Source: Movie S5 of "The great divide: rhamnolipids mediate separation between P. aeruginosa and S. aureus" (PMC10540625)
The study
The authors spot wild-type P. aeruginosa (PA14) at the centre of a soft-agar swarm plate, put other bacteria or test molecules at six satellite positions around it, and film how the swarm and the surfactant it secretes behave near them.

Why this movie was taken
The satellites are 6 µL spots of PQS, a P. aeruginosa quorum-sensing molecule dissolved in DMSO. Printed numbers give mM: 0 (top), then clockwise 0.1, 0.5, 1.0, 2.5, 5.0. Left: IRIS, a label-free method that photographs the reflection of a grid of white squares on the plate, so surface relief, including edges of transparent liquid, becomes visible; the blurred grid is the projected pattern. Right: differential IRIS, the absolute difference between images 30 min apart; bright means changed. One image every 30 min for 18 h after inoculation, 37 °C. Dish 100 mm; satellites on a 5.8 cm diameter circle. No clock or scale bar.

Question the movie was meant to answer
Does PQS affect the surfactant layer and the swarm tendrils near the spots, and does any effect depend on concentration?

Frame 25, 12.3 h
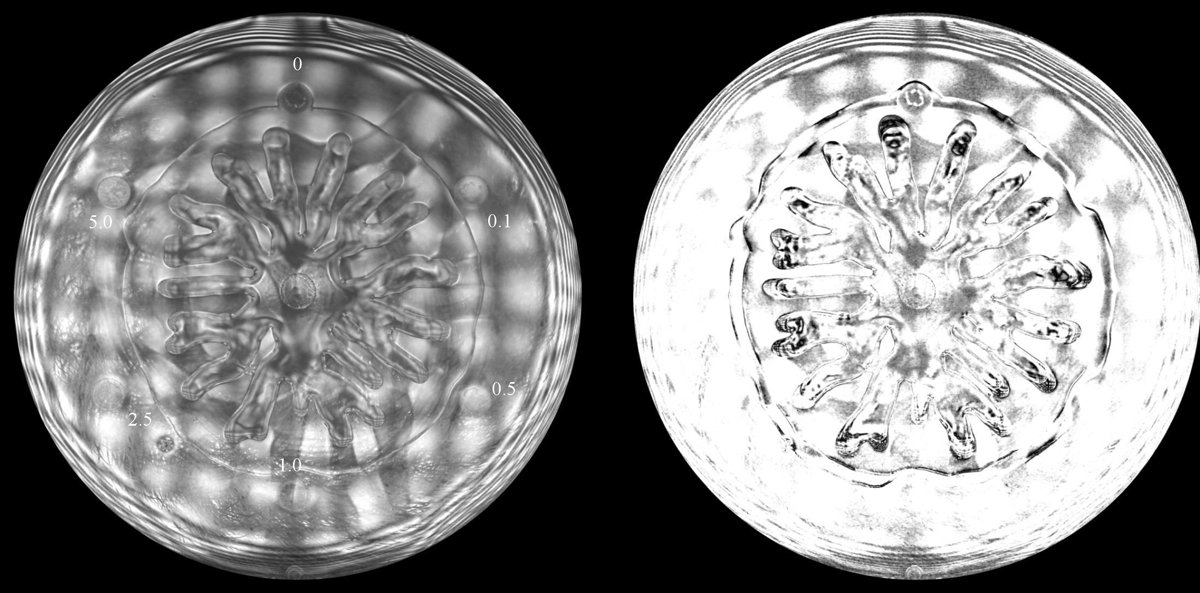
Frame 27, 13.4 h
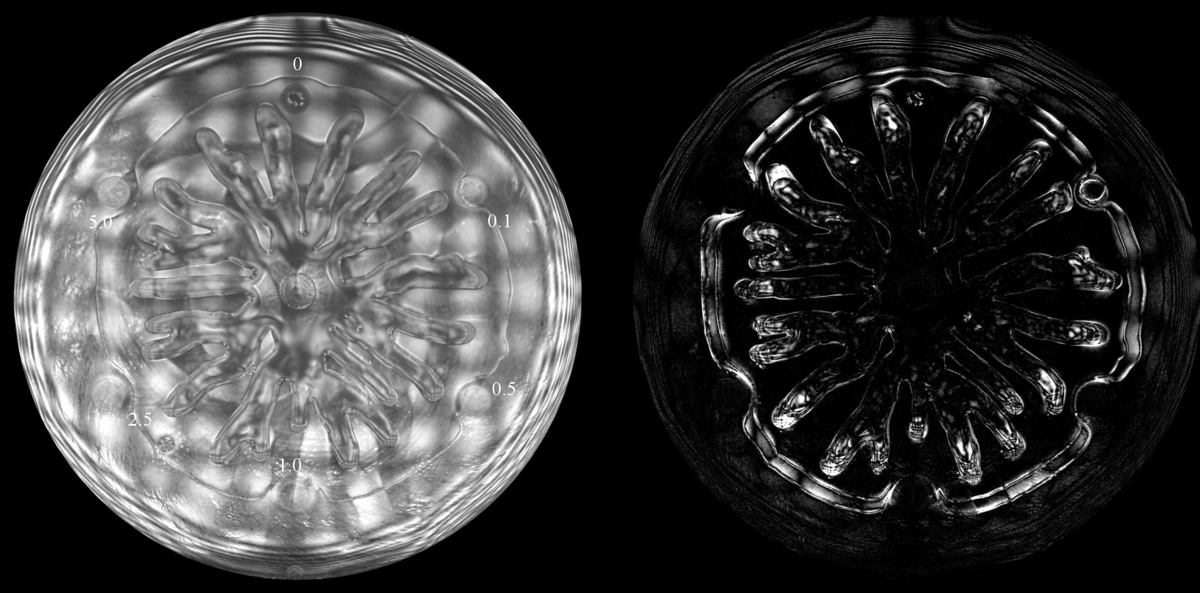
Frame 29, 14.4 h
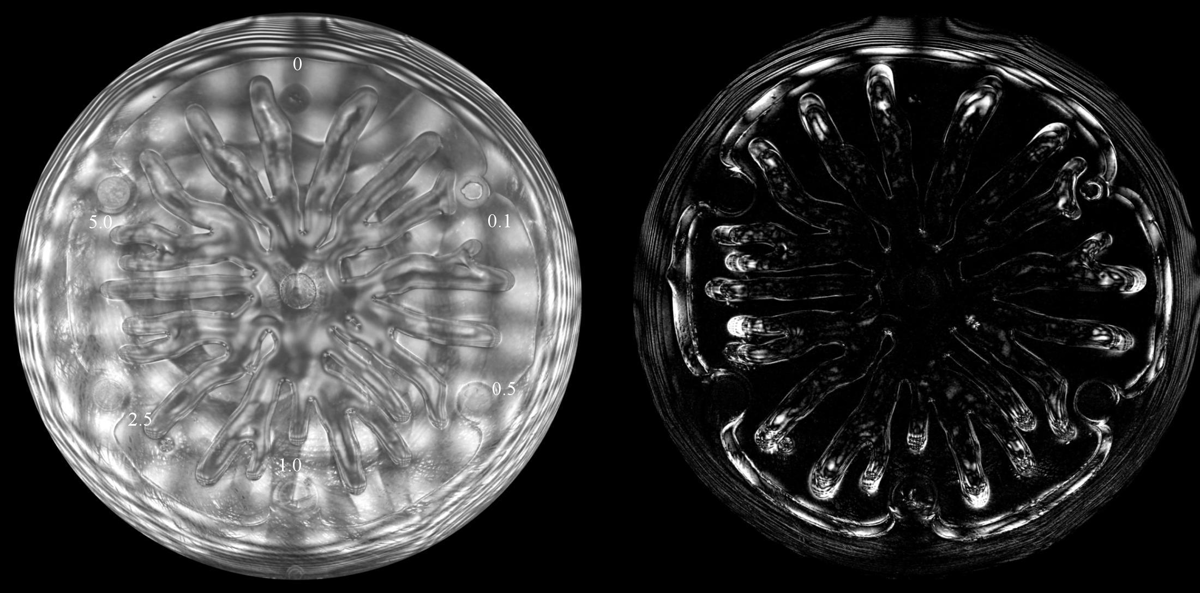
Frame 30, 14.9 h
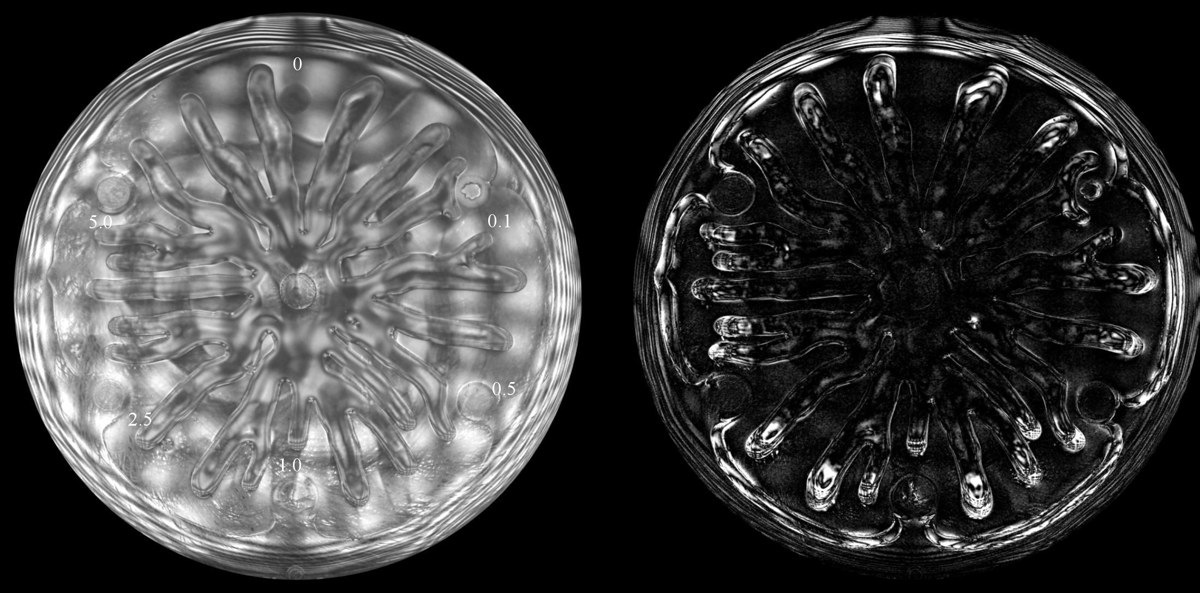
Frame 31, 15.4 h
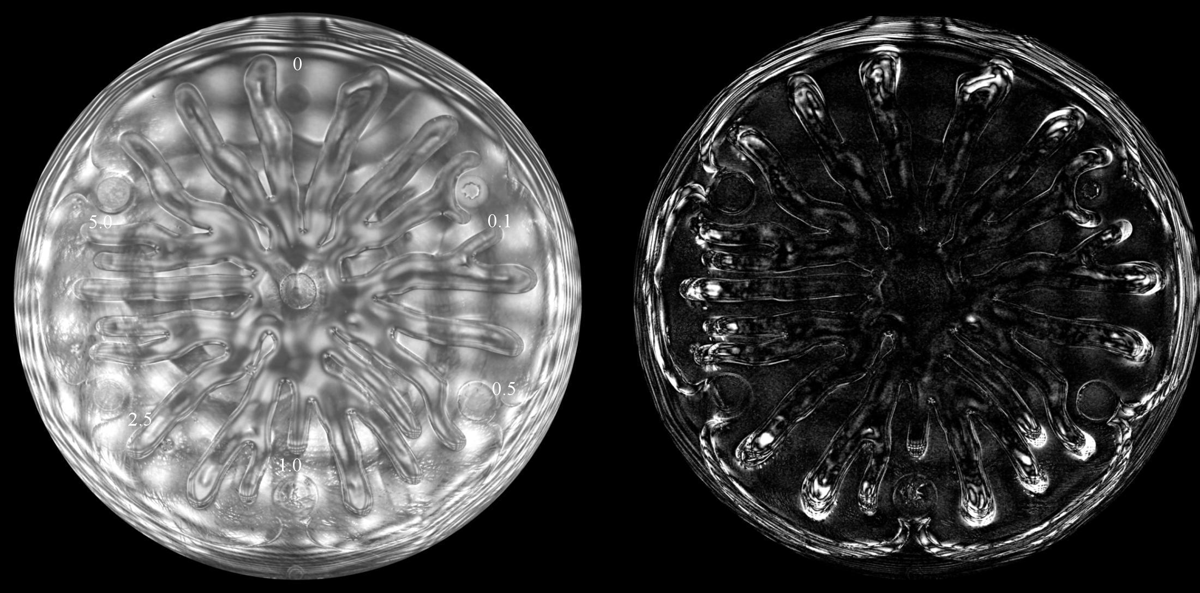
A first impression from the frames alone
The film barrier reaches beyond the drop footprint and seems to saturate at about 1 mM. Seen: the film slows just short of the spots from 12.3 h and forms bays. At the end a ring stands up to about 0.7 mm outside the original margin at 1.0, 2.5 and 5.0 mM, but near the margin at 0.5 mM. Inference: something from the drop has altered wetting past the visible footprint, perhaps dissolved PQS diffusing in the gel. Similar rings across a fivefold dose range could reflect limited PQS solubility, with the excess left as precipitate. The grainy 5.0 mM footprint fits that.

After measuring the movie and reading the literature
Surfactant halo around PQS spots slowly closes in
On one plate, the bacterium's surfactant film first stopped slightly outside spots of the signal molecule PQS, but in the two best-measured rings the gap then shrank over three hours, so ring sizes at the end of the movie do not show that the dose effect has saturated.

The proposed cause and the saturation claim could not be tested: there is one plate, one spot per dose, no variation in waiting time, no map of PQS and no inert-precipitate control.

A Pseudomonas swarm is preceded by a clear film of its own surfactant. Here the film meets spots carrying 0 to 5 mM PQS. The first reader saw it stop beyond the drop and leave rings of similar size at 1, 2.5 and 5 mM, and suggested saturation near 1 mM.

The stand-off is real. Bays form at 4 of 4 spots of 0.5-5 mM and close into rings at about frames 30-31, while the DMSO spot is overrun. But the ring is not at rest. From frame 30 to 36 it falls from 22.0 to 19.5 px at 5.0 mM and from 20.0 to 18.0 at 0.5 mM. The 2.5 mM ring also falls, with one failed frame; the 1.0 mM ring is too poorly fitted to count. So shrinkage is clean in 2 of 4 rings. Against it, both clean rings read the same in their last two frames, and a fixed-centre trace, disturbed by tendril edges, does not fall at 0.5 mM.

With about 7.1 px per mm, the 18 h gap from the frame-1 drop edge is about 0.1-0.3 mm, not 0.7. Later margins give larger gaps, up to 0.56 mm at 2.5 mM and 0.63 at 1.0 mM. The result thus depends on which margin is chosen. The 2.5 and 5.0 mM rings do end within error of each other, which fits the reader's view but equally fits two moving edges caught at a similar stage.

I infer that the ring is a film edge still closing on a spot it surrounded. Why it stops short, and why it creeps in, is untested. I drop any claim that the barrier yields in order of dose: texture change inside the spots is not ordered.

By eye, film also stands outside PDMS and S. aureus (2 of 4 other movies) but not clearly outside tobramycin-treated or ΔrhlAB cells; fits there failed.

The paper already reports the deflection and draws bare gel outside the spots. Its plot shows zero at 0 mM and overlapping values from 0.1 to 5 mM, although its text says the effect rises with dose. That is no step at 1 mM, though saturation at a lower dose remains possible. What is left is modest: the bare collar appears temporary. Rhamnolipids are said to solubilise PQS, a cause worth testing but not shown.

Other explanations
1. PQS (or DMSO) diffuses into the gel and changes wetting beyond the footprint. For: gap at closure, larger at 2.5 and 5.0 than at 0.5 mM at 18 h with two of three margins. Against: a simply spreading zone would not be expected to shrink, though depletion could make it. About 25% as main cause; untested.
2. The drop first wetted a larger area, then its margin receded. For: fitted margin 17.5-18.5 px in frame 1, 16.5-17 in frames 2-4 at the four doses, explaining 0.07-0.28 mm of gap. Against: does not reach 22 px at 5.0 mM. Contributor, about 60%.
3. Generic stand-off of a liquid edge (meniscus, swelling, water layer). For: film stands outside PDMS; the paper suggests a water layer. Against: PDMS is a spreading oil, not an inert precipitate. About 35%.
4. Solubility-limited saturation near 1 mM with precipitate. For: 5.0 mM is grainy from frame 1; 2.5 and 5.0 mM end within error of each other. Against: radii change with time; the 1.0 mM point is the worst fit; no step at 1 mM in the paper's three experiments. About 10%.
5. Position: each dose has one place, so local film speed and rim distance are confounded with dose. Cannot be excluded.
6. Drift or lighting: unlikely; drift <1 px and the ring shows in both panels.

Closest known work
PMC10540625 (source, opened): nearest. Same plate, same deflection, bare gel drawn outside spots, dose plot; does not follow the ring in time in the text read. Left as new: only the shrinkage after enclosure, clean in 2 of 4 rings on one plate.
PMC10327653 (passages): IRIS shows a moving surfactant boundary; PQS deflection cited as upcoming; no ring kinetics there.
PMC10540860 (passages): review reproducing PQS deflection and stating that rhamnolipids raise PQS solubility; no ring kinetics there.
PMC6832071 (Bru 2019): tried, not in the open collection; cited by the above for PQS repelling tendrils.
PMC7376503 (title and opening only): Raman maps of PQS; not opened.

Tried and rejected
Dose-ordered yielding of the barrier: dropped. Footprint texture change at frame 36 is not ordered by dose (0.5 mM 0.73, 1.0 mM 0.27, 2.5 mM 0.68, 5.0 mM 0.15), and activity inside the 1.0 mM spot starts before that at 0.5 mM.
Fits with a 4 px centre limit hit their bounds at 0.5 mM and scattered at 1.0 mM; replaced by 8 px.
Fixed-centre trace: confounded by tendrils, and flat at 0.5 mM.
S2, S3, S6 ring fits failed, even for drop radius; comparison is by eye.
Check of the method: the call-16 fit follows rings visible at 5.0 and 0.5 mM (coverage 0.86-0.93 from frame 32) and finds no consistent ring at 0 mM; at 0.1 mM it misses the inner ring seen by eye.
Searches on PQS solubility gave no usable measurement.

